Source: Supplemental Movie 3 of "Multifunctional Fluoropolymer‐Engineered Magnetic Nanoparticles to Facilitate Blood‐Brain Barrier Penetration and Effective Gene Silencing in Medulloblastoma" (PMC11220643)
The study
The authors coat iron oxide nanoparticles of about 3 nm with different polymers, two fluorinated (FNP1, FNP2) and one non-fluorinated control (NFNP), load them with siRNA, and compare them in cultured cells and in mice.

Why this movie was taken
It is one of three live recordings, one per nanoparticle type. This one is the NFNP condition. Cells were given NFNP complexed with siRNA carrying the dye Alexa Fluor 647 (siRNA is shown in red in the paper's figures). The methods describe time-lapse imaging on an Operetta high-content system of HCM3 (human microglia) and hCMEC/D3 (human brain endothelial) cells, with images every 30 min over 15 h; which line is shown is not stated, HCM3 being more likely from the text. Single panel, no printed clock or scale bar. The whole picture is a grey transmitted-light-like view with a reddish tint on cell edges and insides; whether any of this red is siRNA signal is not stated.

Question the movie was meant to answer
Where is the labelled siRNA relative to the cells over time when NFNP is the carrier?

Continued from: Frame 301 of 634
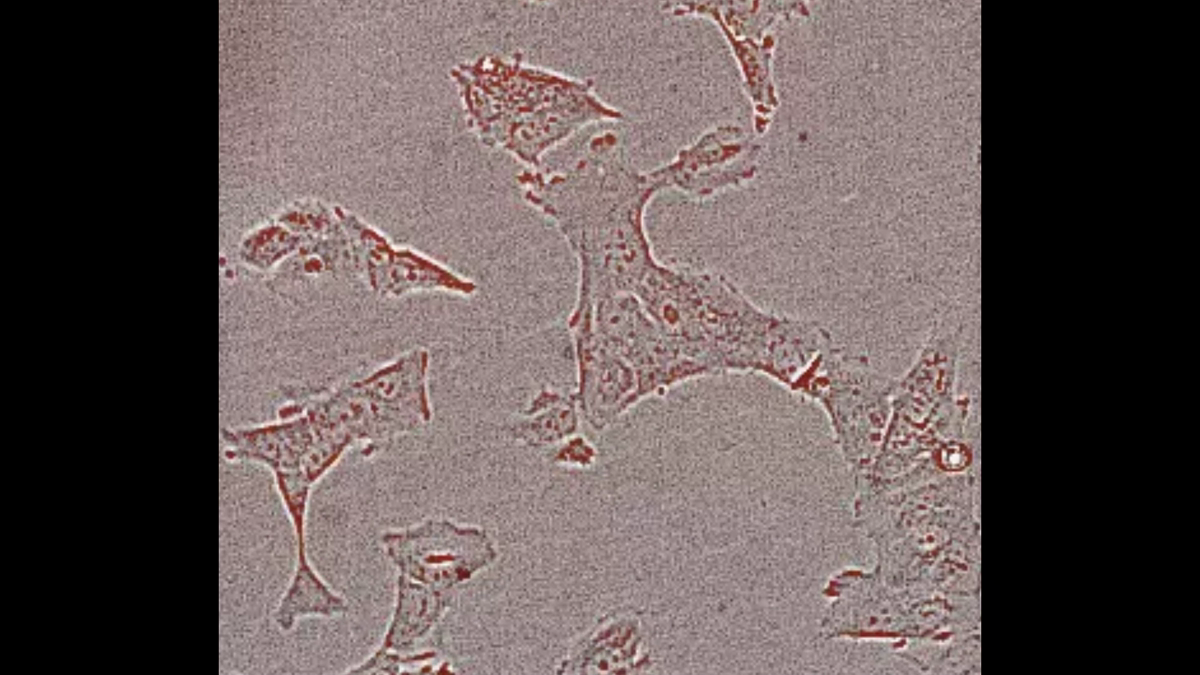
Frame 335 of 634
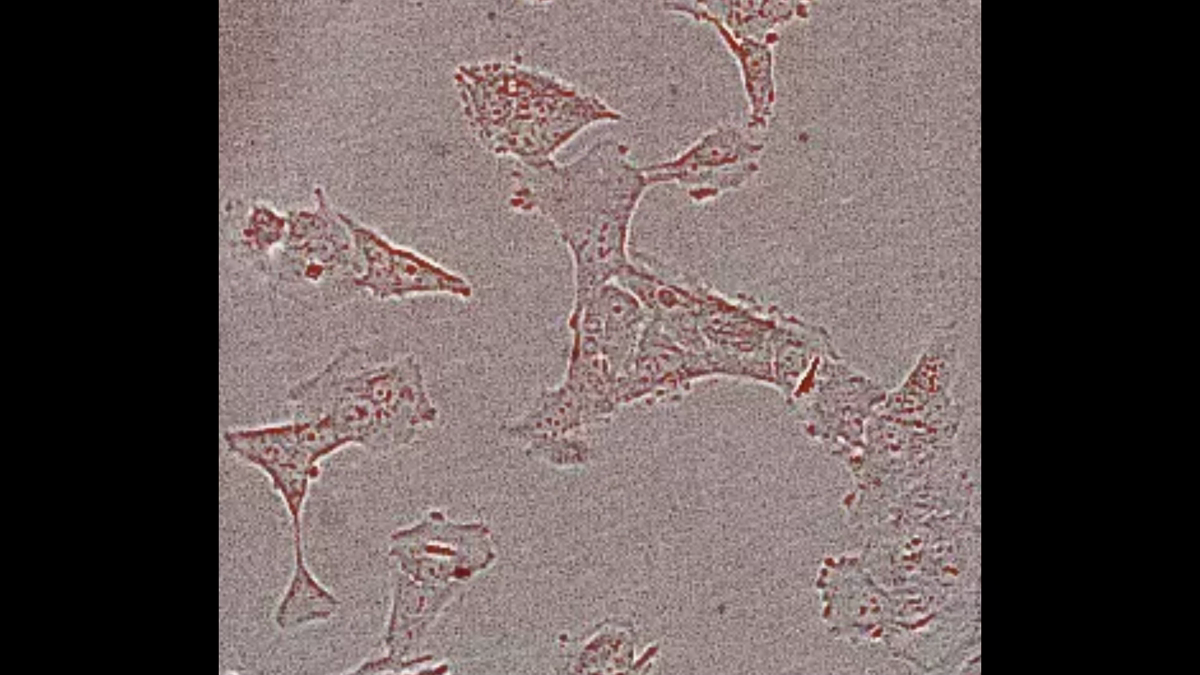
The cells are turning folded, contracted edges back into spreading sheets. In the lower-left group, the cell that ended in a thick, straight margin has lost that bar and laid a broad, faint veil along its upper side, probably an actin-driven lamellipodium. The stalk beside it stays thin and its triangular foot has more inward-curved sides, so that anchored end still seems under tension. In the outer pair, the reverse occurs: the far part draws into a compact granular ball while a thin spike extends nearby.

Contacts are also re-forming. The small granular body below the central cells now runs into them as a broad foot, so it was either a process of that group or a cell that has joined it. The central cell's attached neighbour has reached the upper cell's tip, apparently restoring the link lost earlier. The right-hand ring has gone, favouring a loose body. No granules are identifiable as siRNA, so NFNP uptake stays unresolved.

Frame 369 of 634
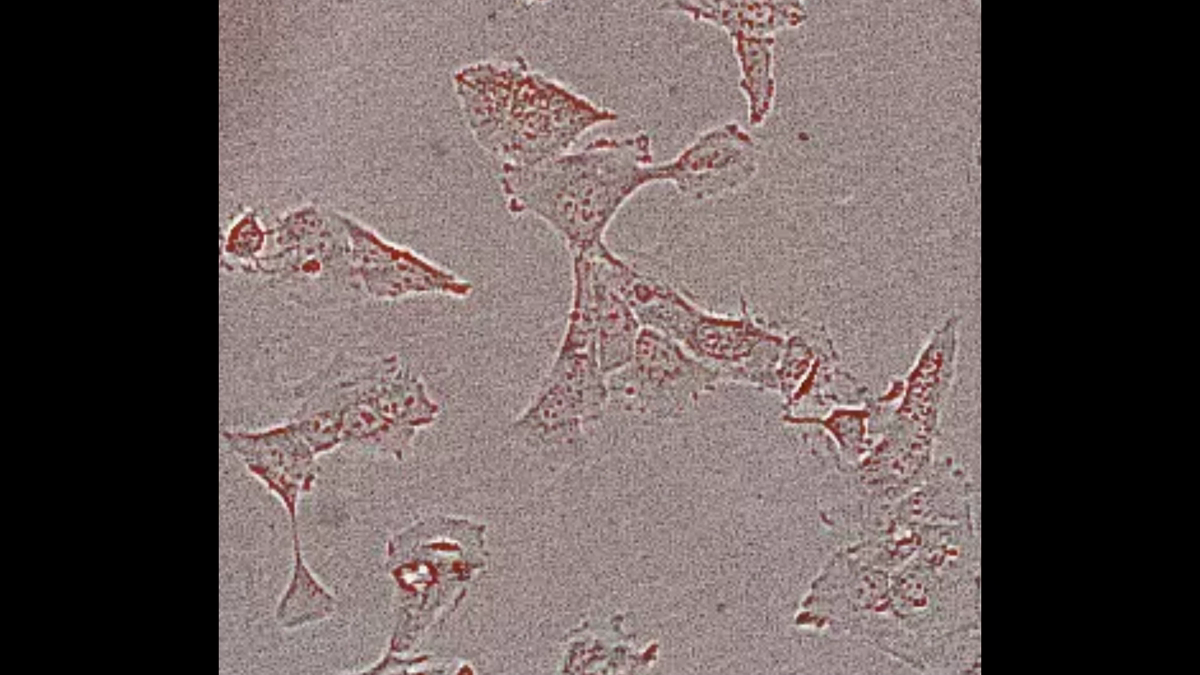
The thin central cell is shifting its body toward its broad front while its connection to the cells below is drawn out. Its nucleolus-like bodies now lie nearer the front, as separate dots, and the former column narrows to a neck, consistent with actomyosin pulling the nucleus and cytoplasm forward while the rear stays adherent. Its front margin has again folded into a knobbed ridge, and its attached neighbour is held by a thinner stalk.

The overlapping cells have exchanged their shared taut lower arc for a thin, ragged edge, probably by local relaxation and renewed spreading. Bright seams now outline probably three cells, more than the two inferred earlier. Beside them, a cell or process has contracted into a small triangle with a thin spike.

The outer pair's granular ball has become a compact refractile body tethered by fine strands, so a rounding cell or detaching fragment is possible. No signal distinguishes siRNA from refractile organelles, so NFNP uptake remains unresolved.

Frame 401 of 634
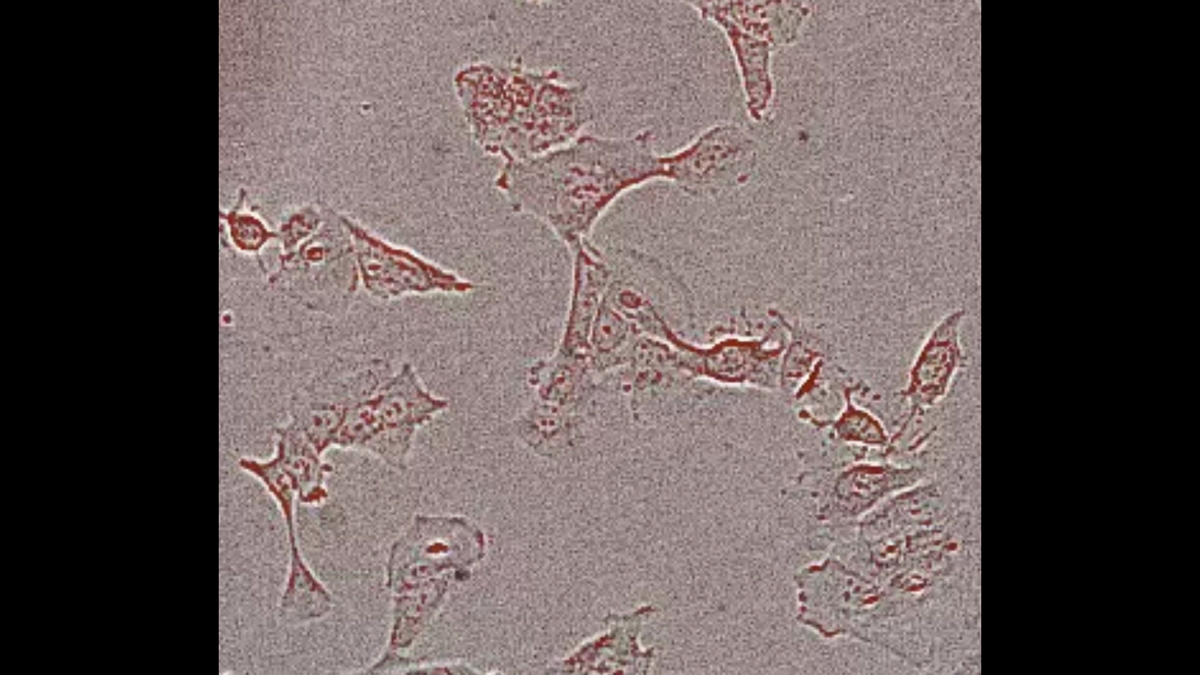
The cells are releasing tension in some margins and building it in others. The large upper cell has lost its straight, pointed edge and drawn up into a knobbed granular mass, probably because its tip adhesion let go. The thin central cell has flattened its front ridge into a faint margin, again favouring a transient ruffle. Its inward-curving edge toward its attached neighbour has thickened, suggesting that actomyosin pull now concentrates there.

Among the overlapping cells, a very thin veil has spread into the bare angle below the central cell's neck, probably a lamellipodium. The elongated cell beside it has gathered its upper margin into a thick, wavy fold, while the foot of the column has shortened and become knobbed.

The outer pair's compact body is now spindle-shaped with a nucleus-like centre, so it is probably a living contracted cell rather than a detaching fragment. The lone lower cell has lost its bright refractile loops and flattened, favouring a fold or vacuole over a lasting cargo deposit. No siRNA signal is separable, so NFNP uptake remains unresolved.

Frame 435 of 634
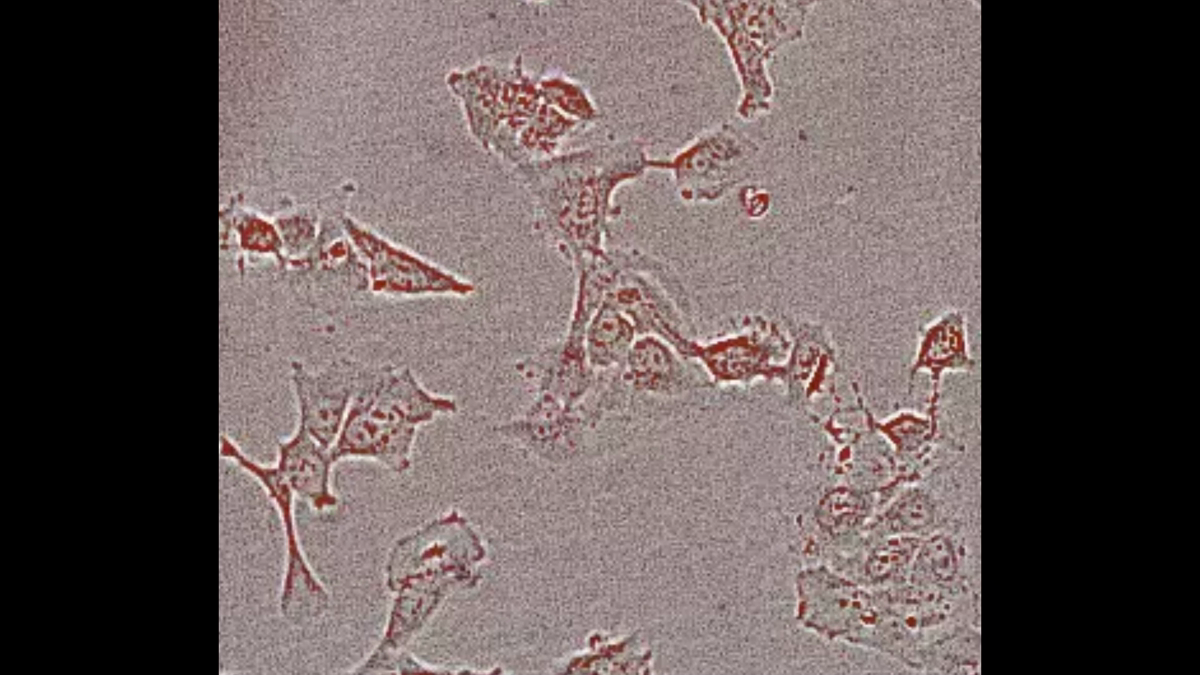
The cells are rounding up in several places while others stay spread. At the side of the large upper cell, a dense, thick-rimmed body has risen, separated by a bright seam from a second compact granular body. These could be two overlapping cells contracting off the sheet or a pair formed by division; no dividing stage is seen.

The central cell has reversed its forward shift: its nucleus-like region lies nearer the neck, which has broadened, while the link to its attached neighbour has thinned to a thread. The earlier forward movement was therefore not sustained migration. Slackened pull at the front, or renewed pull from the rear, would explain this. Two overlapping cells beneath the neck have become rounder, with bright rims, suggesting local thickening.

In the right-hand group, the outer spindle-shaped cell has lost its long tip and contracted into a compact body, joined to the small triangular cell by a beaded strand, probably a stretched retraction fibre. The cells below are flatter, exposing several oval nuclear outlines with dark bodies that are probably nucleoli.

The lower-left cells have spread into a many-cornered sheet with inward-curving edges. The stalk has thickened, while its foot stays a thin, narrowing triangle with two firm edges, so it remains anchored under tension.

A new refractile ring beside the attached neighbour could be debris or a cell fragment. siRNA remains indistinguishable from organelles, leaving NFNP uptake unresolved.

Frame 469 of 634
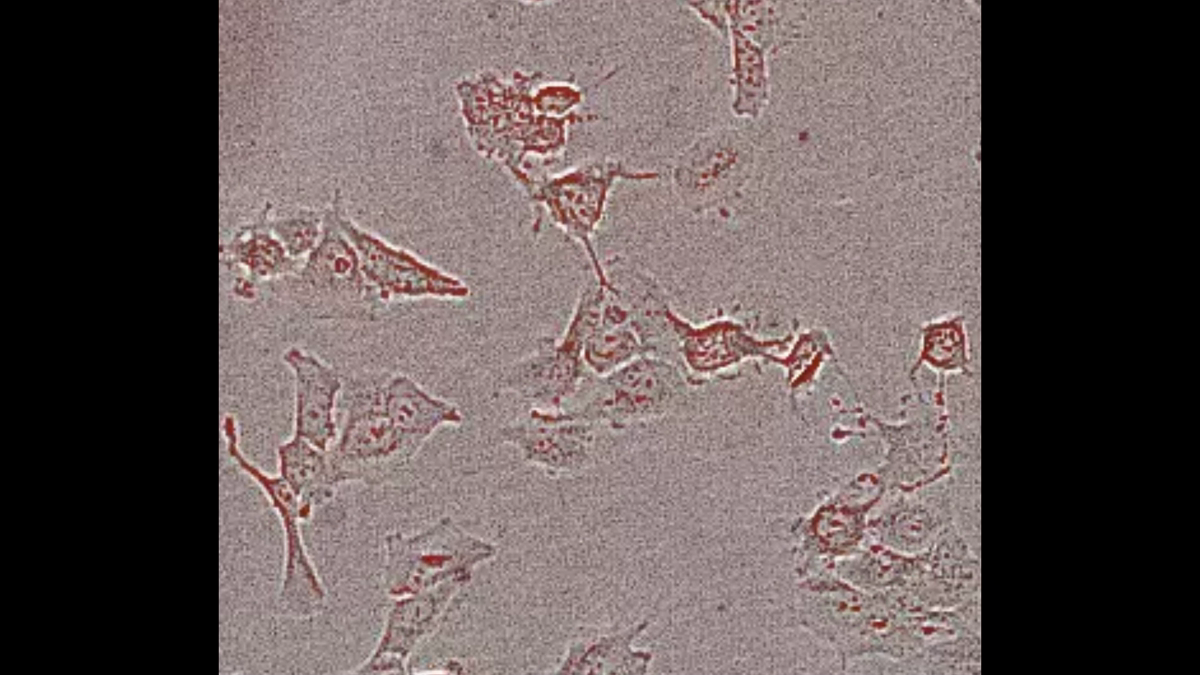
The thin central cell has contracted strongly for the first time, giving up its broad front sheet and drawing into a compact, thick-edged triangle around its nucleus-like region. Its neck, which had broadened, is now a narrow strand to the cells below, so the body is pulling away while that anchor holds. The thread to its attached neighbour has parted, leaving a straight stub. Actomyosin contraction with loss of front adhesions would explain all three. The former neighbour has flattened into a faint sheet with its granules gathered centrally, probably spreading as the pull on it ended.

The two compact bodies at the side of the large upper cell now have separate thick rims and send out thin processes, so they are probably two living cells, contracted or newly divided.

Below the neck, the two rounded cells have lost most of their bright rims and spread, so that thickening was temporary. In the right-hand group the small triangular cell has also thinned into a sheet, while one cell below has become rounder and thick-rimmed; the outer compact cell stays tethered.

The refractile ring has gone, favouring loose debris. The neighbour's central granules could be endosomes or other organelles, so NFNP uptake remains unresolved.

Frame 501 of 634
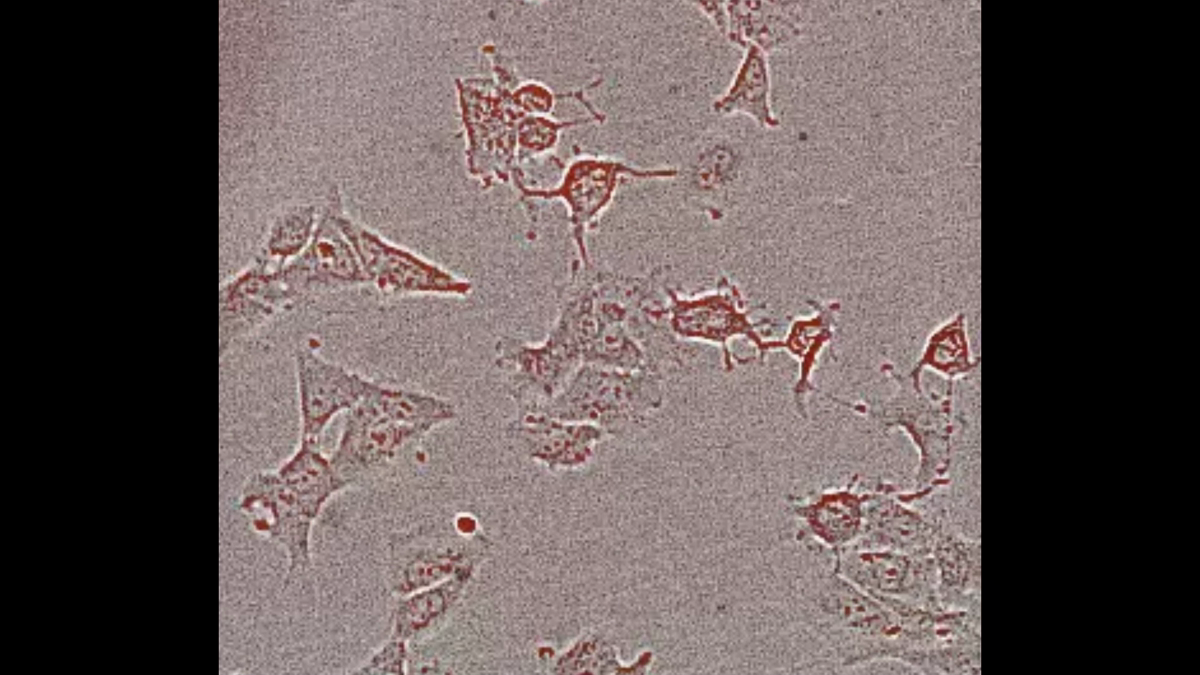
The thin central cell has continued its contraction and is letting go of the cells below. Its triangular body has rounded into a thick-rimmed form on three slender processes, and the strand that was its neck now tapers to a free-looking tip short of those cells. The rear anchor has therefore probably released, although a thread too fine to see could remain. Sustained actomyosin pull would explain this; the surviving arms suggest retraction between adhesions, though rounding before division or death is possible. The cells below have lost their remaining thick rims and lie flatter, perhaps because that pull ended. The two bodies beside the large upper cell have become rounder, each with a slender process, so contraction is not confined to the central cell.

In the lower-left group, the long stalk and its triangular foot have gone, replaced by a broad, many-cornered cell with a short tail: a stretched process can be reabsorbed into a spreading body. The column-shaped cell at the top has become a taut triangle on two feet.

A bright-rimmed sphere beside the lone lower cell could be a fragment, dead cell or debris. Nothing identifies siRNA, so NFNP uptake stays unresolved.

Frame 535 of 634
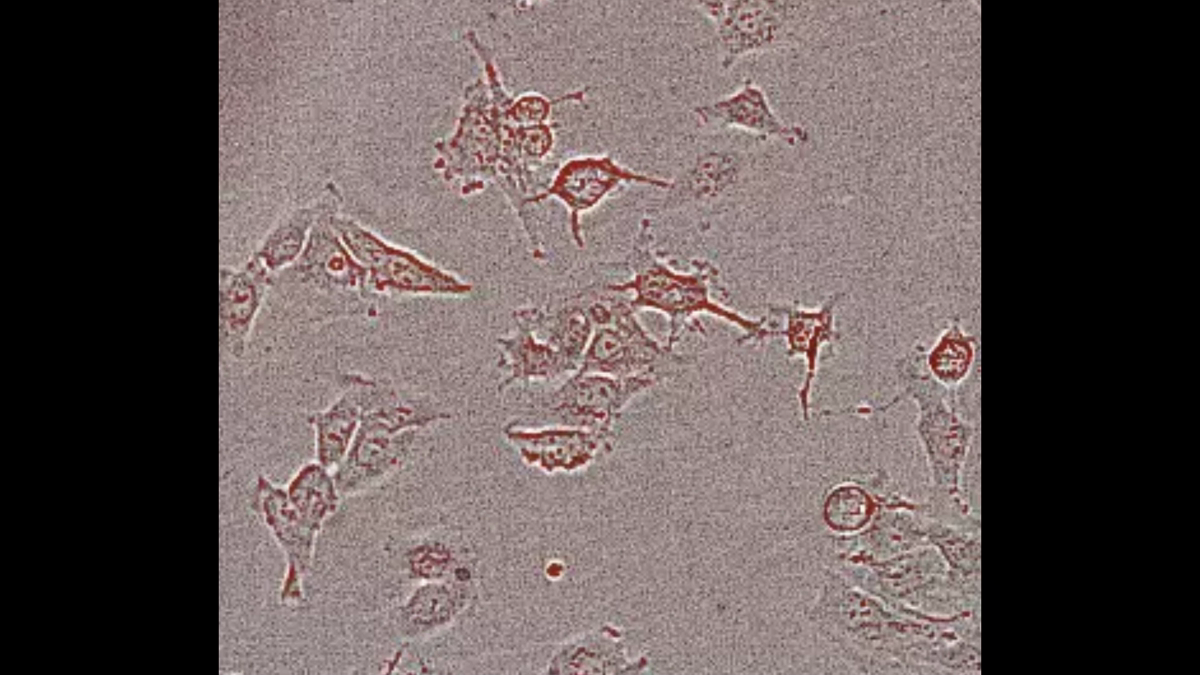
The thin central cell has finished separating from the cells below: its lower arm is now a short, straight stub with bare substrate beyond it. Its body remains angular on three processes rather than rounding further, so retraction between adhesions now fits better than early division or death. Beside it, the elongated cell has shifted toward the overlapping cells and drawn its link to the small compact neighbour into a longer, tapering process, probably by actomyosin pull against that anchor.

In the right-hand group, the cell that was already compact and ragged-rimmed has completed its rounding into a smooth, thick-rimmed sphere with one short process, and the compact cell above has also rounded. Rounding before mitosis, adhesion loss or early death could each do this; no division is visible. The large upper cell has released its straight margin and stands on long, thin processes, while the two round bodies at its side persist without respreading, one holding a knob-tipped process.

The sphere beside the lone lower cell is gone, and a similar one lies on bare substrate, suggesting a loose body. NFNP uptake remains unresolved.

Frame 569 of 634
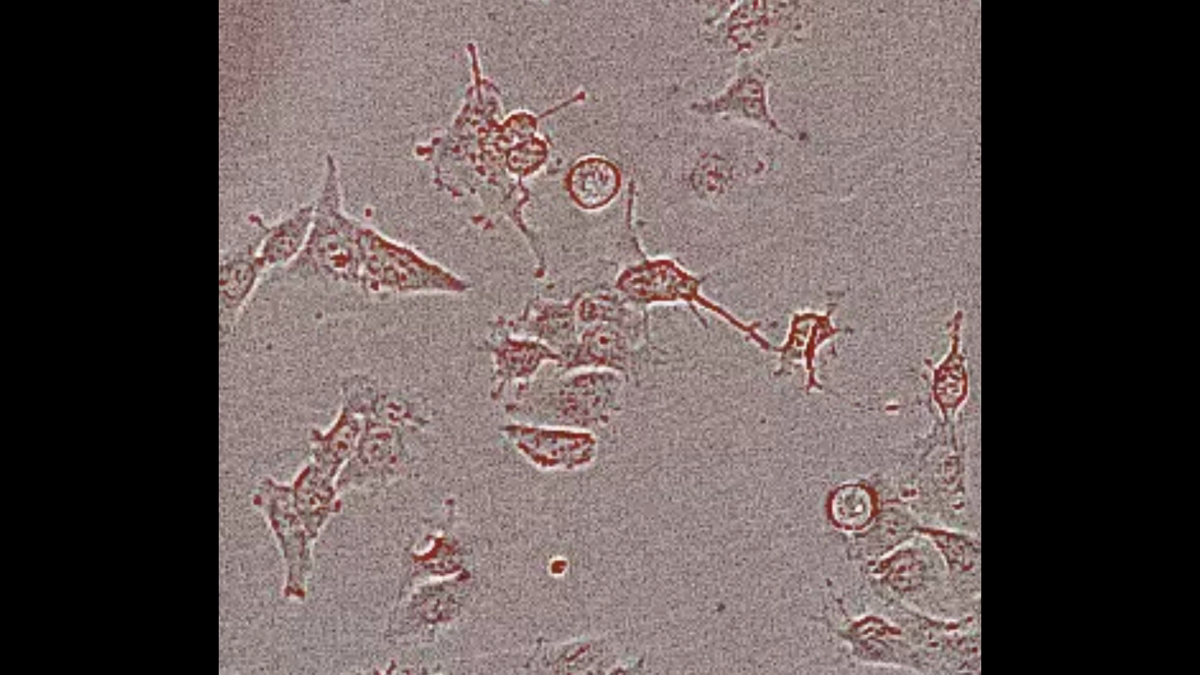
The thin central cell has rounded up completely: its three processes are gone and a smooth, thick-rimmed sphere remains where its angular body lay. Loss of adhesions, cortical actomyosin tension and internal pressure would produce this shape. Mitotic entry is possible, since the outline is smooth and unblebbed with irregular material gathered centrally. Detachment fits as well: the cell gave up its sheet, neck and arms over several images, and in other cells partial adhesion loss alone triggers actomyosin-driven rounding that resembles the mitotic kind (PMC10165398). Early death is also possible, and no division is visible.

The sphere in the right-hand group has kept its shape, with its short process reduced to fragments, so it may be in the same state. The two bodies beside the large upper cell also stay round. The compact right-hand cell has instead stretched into a spindle with a long process, showing that its rounding was reversible. A wider view of this same culture shows many other small, rounded or knobbed cells, so the change is not peculiar to this group.

The elongated cell has smoothed its ragged margin and sent a thin process toward the central sphere, while its link to the compact neighbour holds. Unlike cells given FNP1 at the same image number, these show no bright intracellular clusters, so NFNP has delivered no comparable visible load; lesser uptake, and any link between carrier and rounding, remain unresolved.

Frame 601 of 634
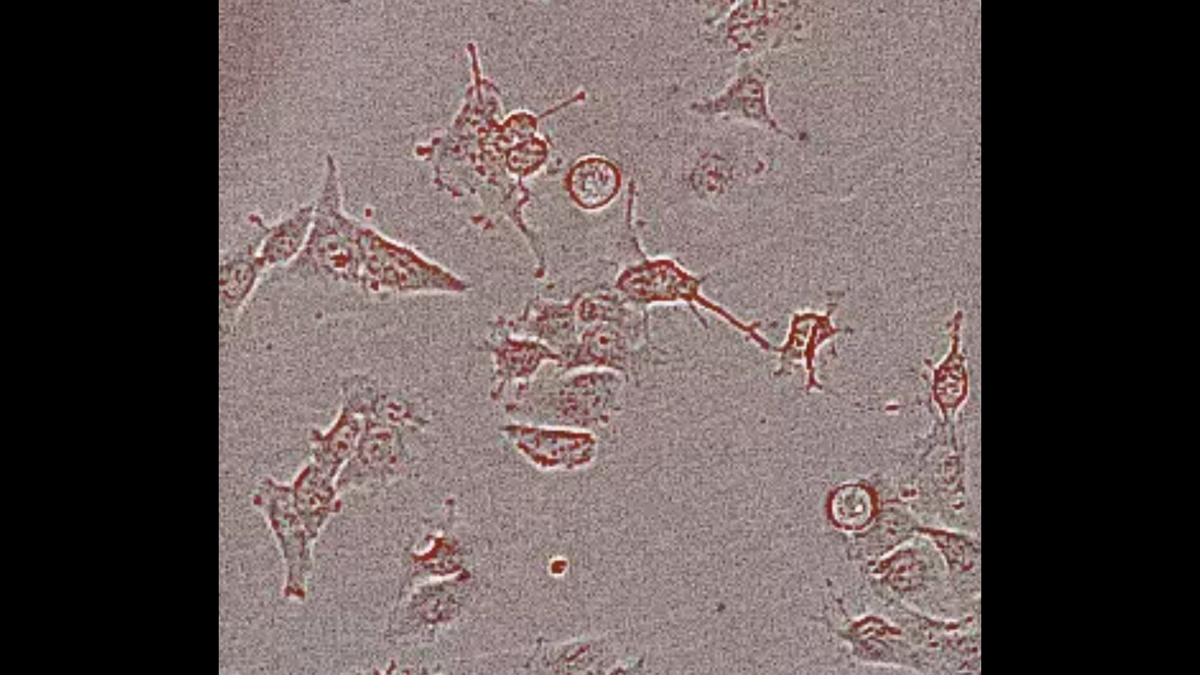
The cells show no change because the last recorded image is simply being held: both rounded spheres, the elongated cell's thin process and its link to the compact neighbour, and even the finest spikes and the loose sphere on bare substrate are the same. This is not a pause in actin and myosin activity.

The stillness therefore cannot be read as arrest, death or NFNP toxicity, and it does not show how long the spheres stay round. Whether the central cell and the right-hand one were preparing for mitosis, losing adhesion or dying stays open, because no division, blebbing or respreading is seen. No siRNA signal can be separated from refractile edges and organelles, so any NFNP uptake too weak for this display remains unresolved.

